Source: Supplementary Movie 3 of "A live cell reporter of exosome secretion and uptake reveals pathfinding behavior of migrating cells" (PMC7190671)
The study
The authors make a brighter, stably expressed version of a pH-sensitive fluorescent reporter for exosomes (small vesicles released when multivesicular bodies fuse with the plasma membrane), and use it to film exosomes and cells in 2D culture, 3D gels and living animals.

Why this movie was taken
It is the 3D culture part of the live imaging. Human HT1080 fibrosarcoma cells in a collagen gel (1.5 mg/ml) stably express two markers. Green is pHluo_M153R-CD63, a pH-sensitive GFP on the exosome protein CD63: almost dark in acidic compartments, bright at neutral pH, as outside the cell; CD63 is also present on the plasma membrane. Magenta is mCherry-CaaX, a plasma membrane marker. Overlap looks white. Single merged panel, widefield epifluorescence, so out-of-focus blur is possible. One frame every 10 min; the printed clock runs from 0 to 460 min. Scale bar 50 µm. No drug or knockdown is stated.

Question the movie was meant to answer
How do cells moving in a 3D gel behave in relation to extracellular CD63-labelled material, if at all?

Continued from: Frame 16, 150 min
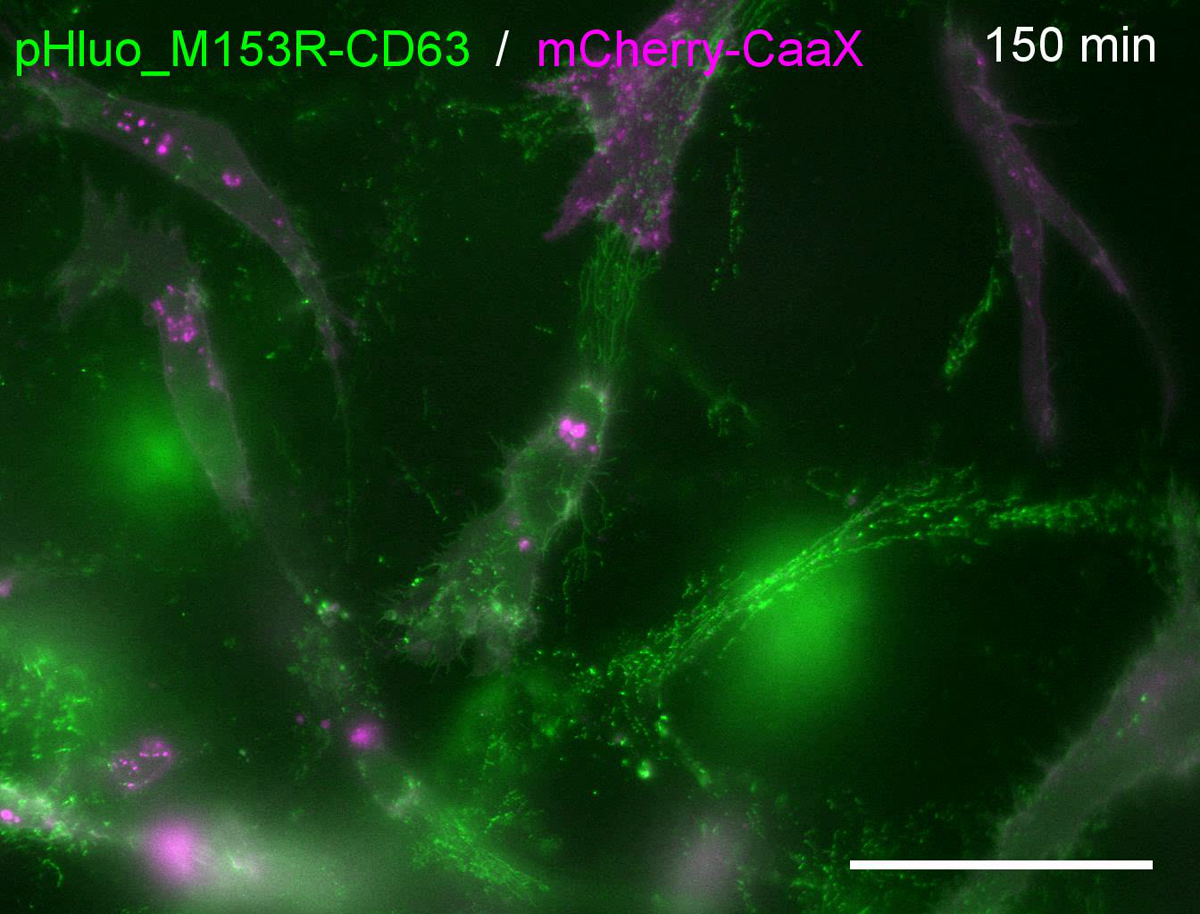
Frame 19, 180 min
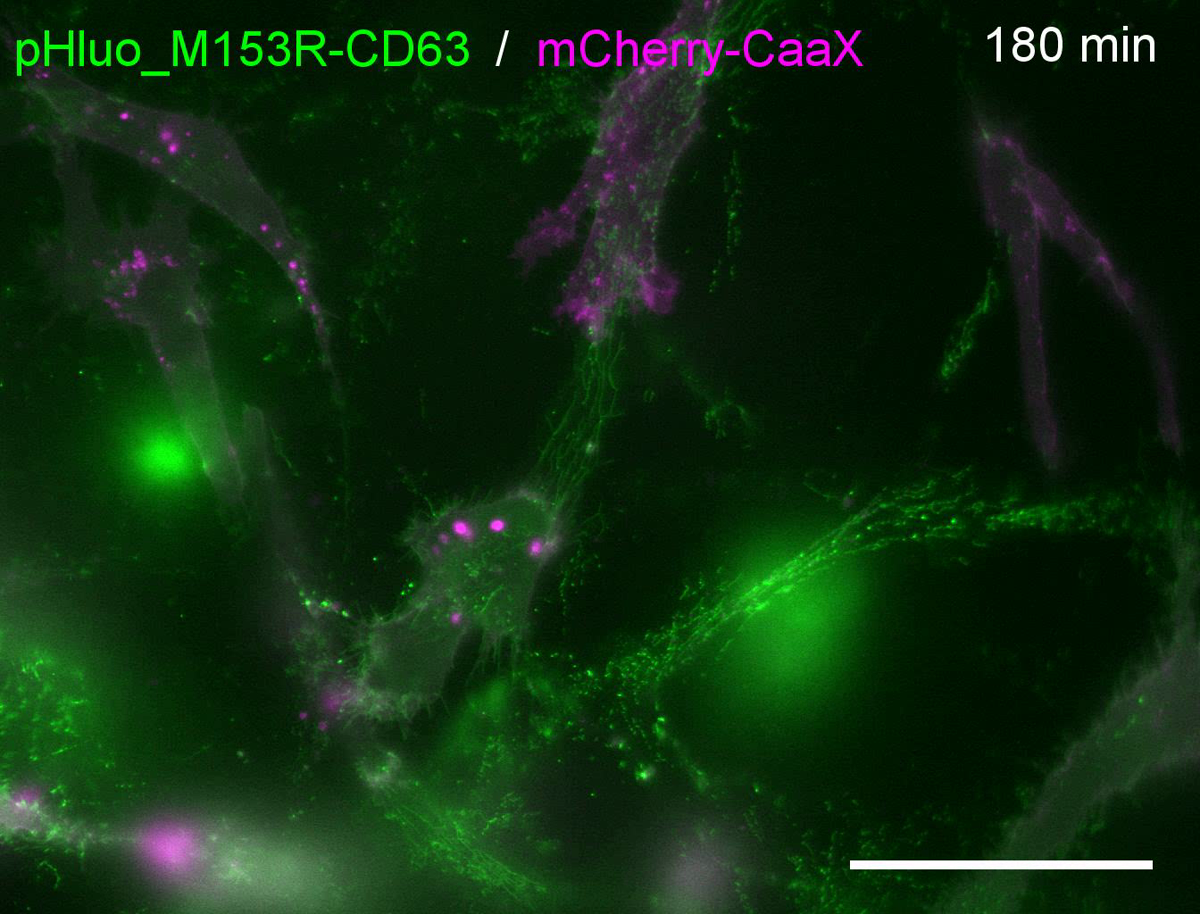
The leading cell pulls its body up over its front. Its rear advances about 18-20 µm, fairly evenly, while the front gains about 11 µm, so the cell shortens and widens. The front splits: the lobe facing the row's far end advances, while the one toward the long bundle withdraws into CD63-bearing spikes, so nearby deposit alone does not choose direction. The clustered mCherry-filled endosomes separate after 170 min, probably as the rear spreads.

CD63 puncta that lay under the fan hold roughly their position and stay bright as the body slides over them, suggesting many are extracellular and not rapidly internalised, though single puncta cannot be traced.

The follower keeps to the leader's fibres and gains about 15 µm, nearly keeping pace, which strengthens the follower reading.

The spindle cell's blurred process again reaches the branched cell's rear, and its endosomes and CD63-bearing rear follow by another 6-7 µm along the same line, pulling fibres out behind. It is taking the ground the branched cell's tail gave up. The forked cell near the short bundle withdraws its rear by at least 15 µm, leaving a faint strand; its sister branch, which I described as thinning at 150 min, has thickened again.

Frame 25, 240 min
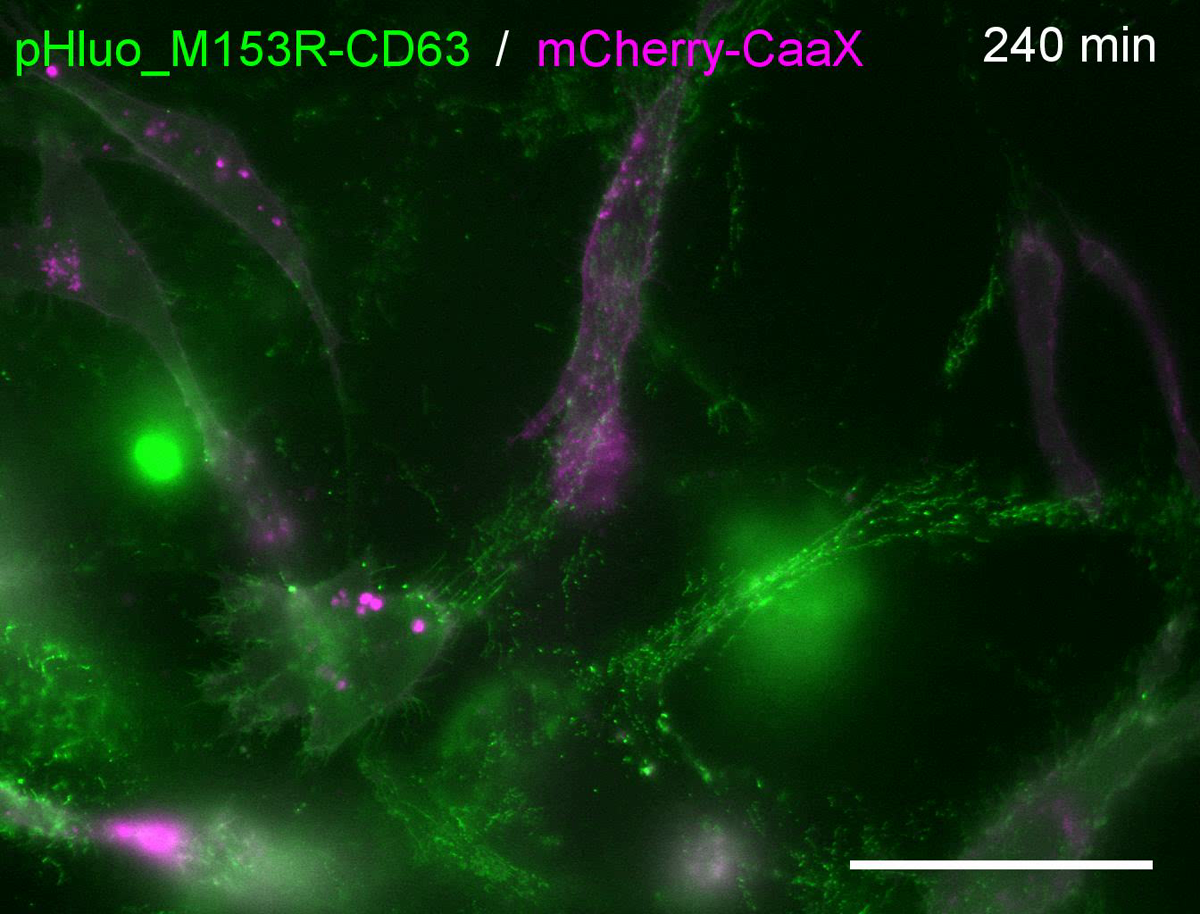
The leading cell now turns away from the nearest deposit, weakening a simple trail-following account. Until about 200 min its front advances over the ring-shaped body and touches the CD63 fibres just drawn out by the spindle cell's rear. A broad, spiky fan then spreads sideways past them, while the rear advances about 26 µm in all, probably by repeated contraction and adhesion release. Another row of bright puncta thins to one or two spots as the fan covers it. This is compatible with uptake and quenching, but also with masking, displacement or defocus.

The spindle cell slips past this front: its endosomes advance about 29 µm, fastest around 200-220 min, over the puncta and up to where the branched cell's tail had been. That is a second case of one cell taking another's vacated track.

The follower's front advances about 30 µm along the leader's fibres, pausing around 210 min and nearly keeping pace, though shared collagen could guide both. The fibres become more beaded and broken, suggesting that drawn-out membrane can itself yield punctate trails.

By 240 min the two arms of the "forked cell" look separate, so they may be two overlapping cells. One reaches the long bundle's far end; the rears leave faint CD63 strands.

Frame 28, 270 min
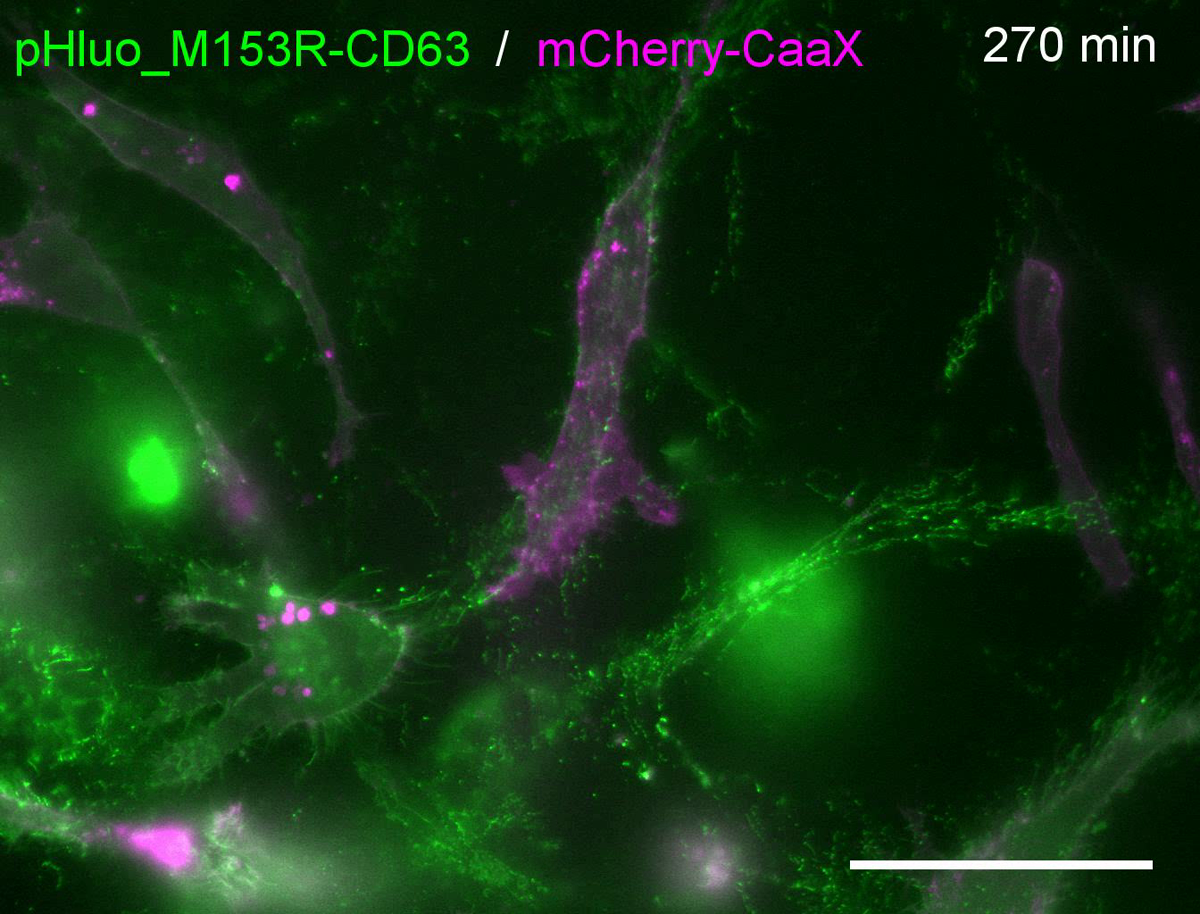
The leading cell resolves its broad fan into competing arms, so forward movement slows. After 250 min clefts deepen between the lobes; by 270 min two main arms remain, and a third spike has collapsed into CD63-bearing fibres, probably as adhesion failed. The rear gains about 8 µm, about half of it in the first 10 min, while the large mCherry-filled endosomes advance about 13 µm. The arms approach another CD63-rich patch, so the turn wasn't simply away from deposits, though the patch may lie deeper.

The follower's front advances about 20 µm, fairly steadily, narrowing its gap to the leader from about 28 to 15 µm. Its side lobes probe elsewhere, but its longest lobe stays on the leader's fibres, strengthening the follower reading. Fibres under it become hard to see, which could be masking or uptake.

Beside the follower, a CD63-rich, spiky process rises into focus from about 260 min. It comes from the blurred CD63-bright body at the long bundle, which is therefore probably a cell at another depth.

In contrast, the narrow cell crosses the long bundle's far end by about 12 µm without turning along it. A CD63 spot at the leader's edge brightens, probably neutral-pH material gathering there or coming into focus.

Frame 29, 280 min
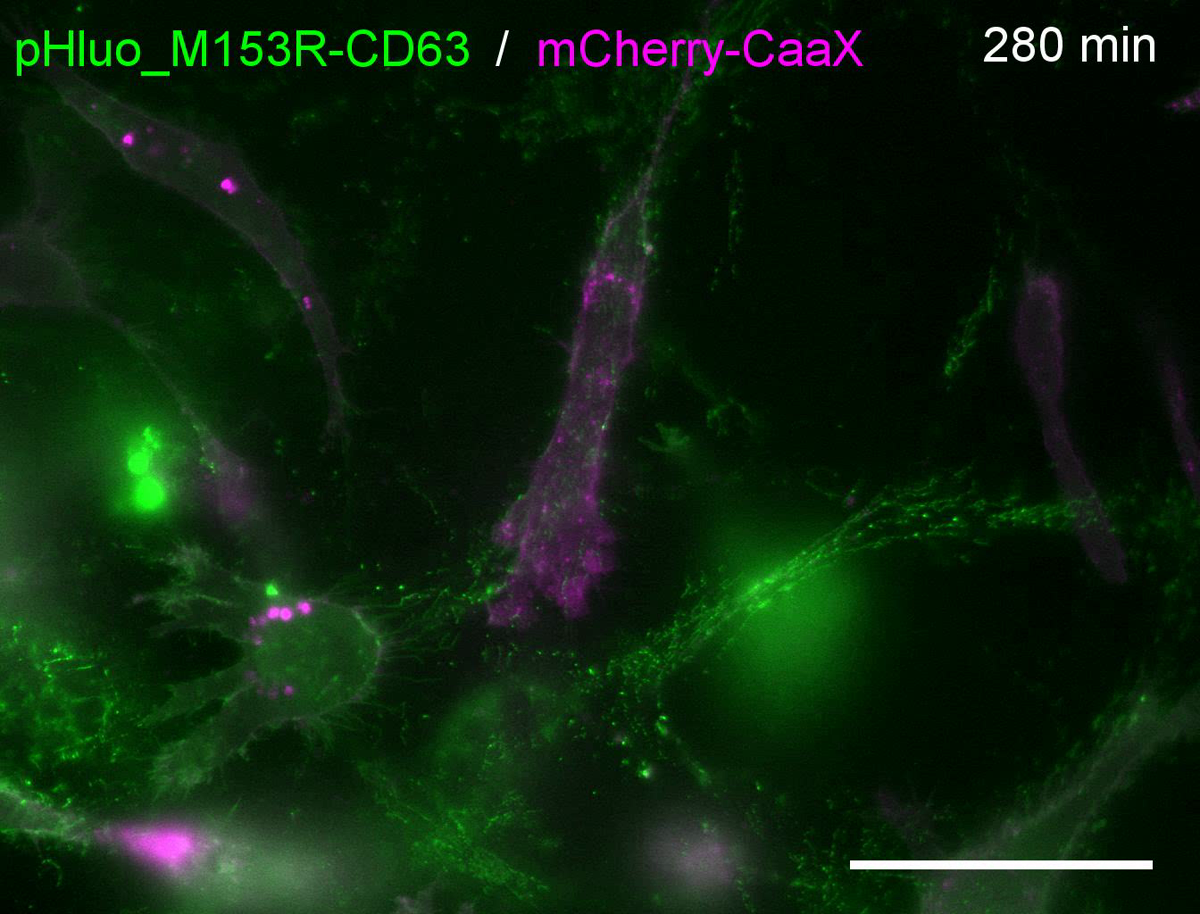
The leading cell is reinforcing both main arms instead of letting one win, so the tug-of-war at its front persists. The upper arm forks and its farthest tip gains about 5 µm, while the lower gains about 4 µm. The cleft between them hardly moves as the rear and large mCherry-filled endosomes advance about 4 µm, so the body is being drawn up between opposing adhesions. The CD63 spot at its edge stays put as the endosomes pass it, so it is probably anchored outside and not carried as cargo.

The follower consolidates its front: its side lobe withdraws about 11 µm and the rest broadens into two ruffled lobes. One remains at the leader's fibres, but both point across them, so my reading that it stays on that track is weaker here. The gap widens slightly, to about 19 µm, and intact fibres reappear between the cells.

The bright CD63 mass ahead of the leader resolves into several bodies, probably by coming into focus, although break-up is possible.

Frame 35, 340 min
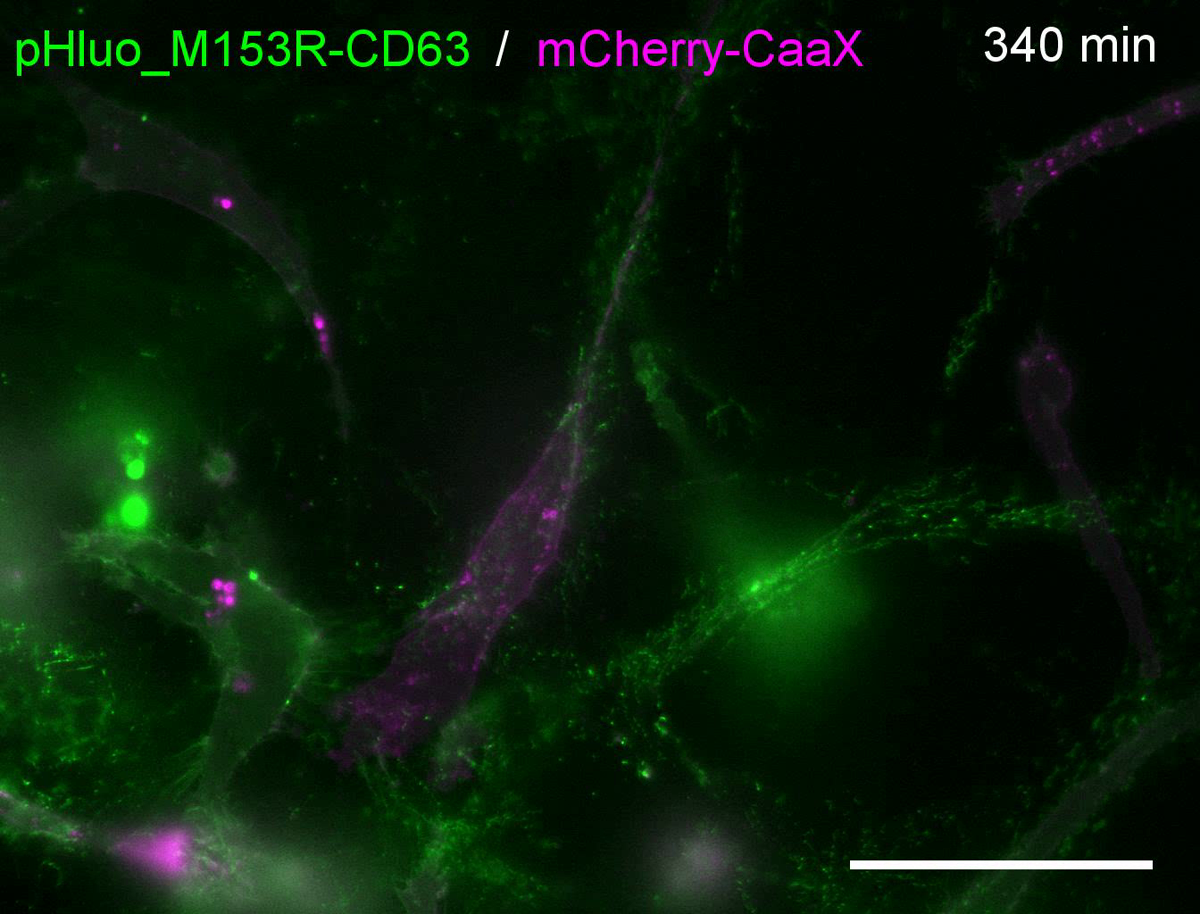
The leading cell's tug-of-war has become a two-ended stretch. Its upper arm consolidates one prong and reaches the bright CD63 bodies by about 310 min, while its lower arm stays extended. The rear advances about 10 µm, mostly before 320 min, then nearly stalls, giving a crescent-shaped cell. The largest CD63 body shifts about 3 µm toward the arriving arm by 300 min, perhaps because the cell pulls on collagen, then stays bright: contact without visible uptake. After 310 min the edge spot moves with the membrane, so I was too confident that it was fixed in the matrix.

The presumed follower resolves its two-lobed front by about 320 min, withdrawing the lobe nearer the long bundle. It advances about 34 µm, crossing the leader's fibres and heading past its rear, which weakens the follower reading. A long, thin tail lengthens behind it, flanked by CD63 puncta.

The CD63-rich process from the cell at the long bundle grows about 15 µm toward that tail. It runs across open gel and converges with the old fibre of the leader's abandoned arm only near its upper end, so the fibre did not guide most of its growth.

The narrow cell keeps crossing the long bundle, while a newly arrived cell approaches the short bundle's end.

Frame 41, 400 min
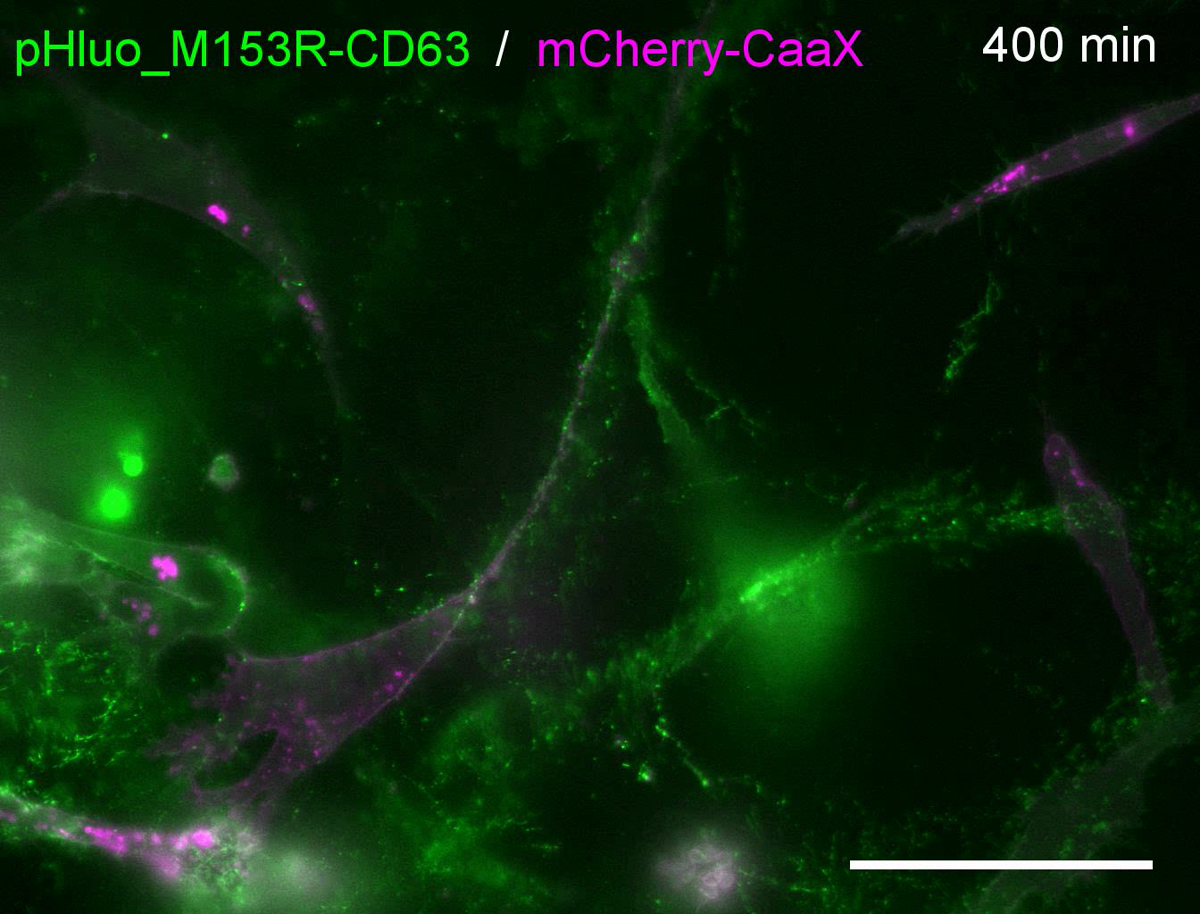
The leading cell has ended its two-ended stretch: its lower arm tapers by 370 min and collapses by 380 min, leaving thin CD63-bearing fibres, probably because its adhesions failed. With that brake gone, the cell rounds its rear and draws back about 12 µm toward the arm near the large CD63 bodies; its mCherry-filled endosomes follow. The two largest bodies stay bright, so uptake of them isn't evident. The edge spot disappears by 360 min, compatible with uptake and quenching, dispersal or defocus.

The presumed follower advances about 30 µm, fastest at the end, into the ground the arm vacated, partly restoring the link between the two cells. It nears the arm just before the collapse, so contact-triggered retraction is possible. Its front then splits around a gap, while its still-anchored tail stretches to about 100 µm beside CD63 puncta. The CD63-rich process from the cell at the long bundle gains about 9 µm and ends within about 3 µm of that tail.

The newly arrived cell extends about 16 µm past the short bundle, and the narrow cell draws its rear up toward the long one while its body lies across it: neither turns along the deposit.

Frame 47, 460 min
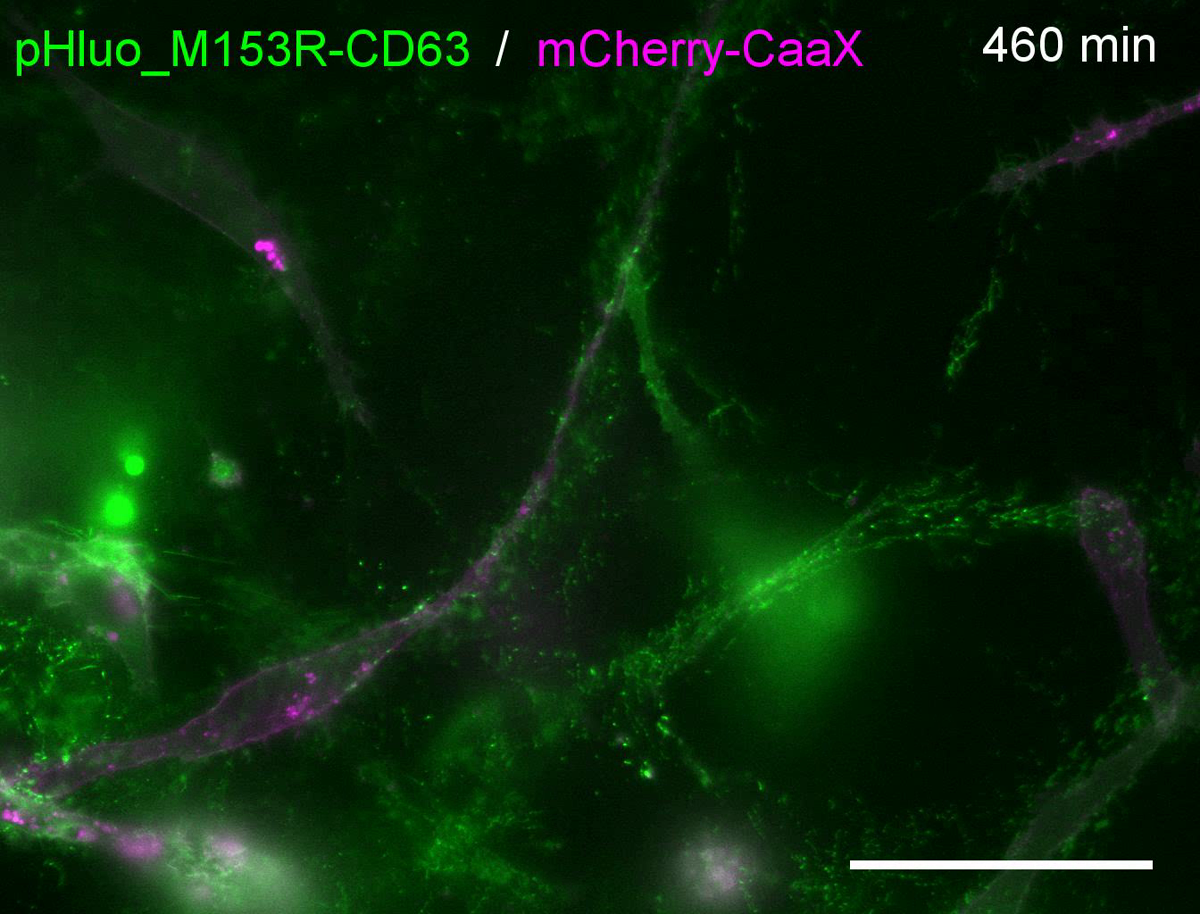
The leading cell continues retracting: its rounded edge draws back about 15 µm, mostly by 420 min, leaving thin CD63-bearing fibres. Its CD63-rich membrane bunches beside the two large bodies, probably through contraction and folding, although local exosome release or a focus shift could also brighten it. Both bodies remain bright, so contact still shows no evident uptake.

The presumed follower resolves its split front. Its longest prong gains about 22 µm, mostly by 430 min, skirting the dense CD63 patch to overlap a neighbour with abundant mCherry-filled endosomes; its competing prongs then collapse, leaving a spindle. It has bypassed the leader, so "follower" describes the route it took more than a lasting pairing. Its long tail holds, probably still anchored, with CD63 puncta beside it. By 420 min the CD63-rich process from the cell at the long bundle overlaps this tail, and CD63 signal then gathers at the crossing, so the two cells have probably met, if they lie at the same depth.

The newly arrived cell withdraws its tip about 17 µm from beyond the short bundle, leaving faint CD63-bearing strands, while the narrow cell's rear gains about 10 µm and reaches the long bundle. Overall, cells leave and contact CD63 deposits, but following is inconsistent and uptake remains unproven.

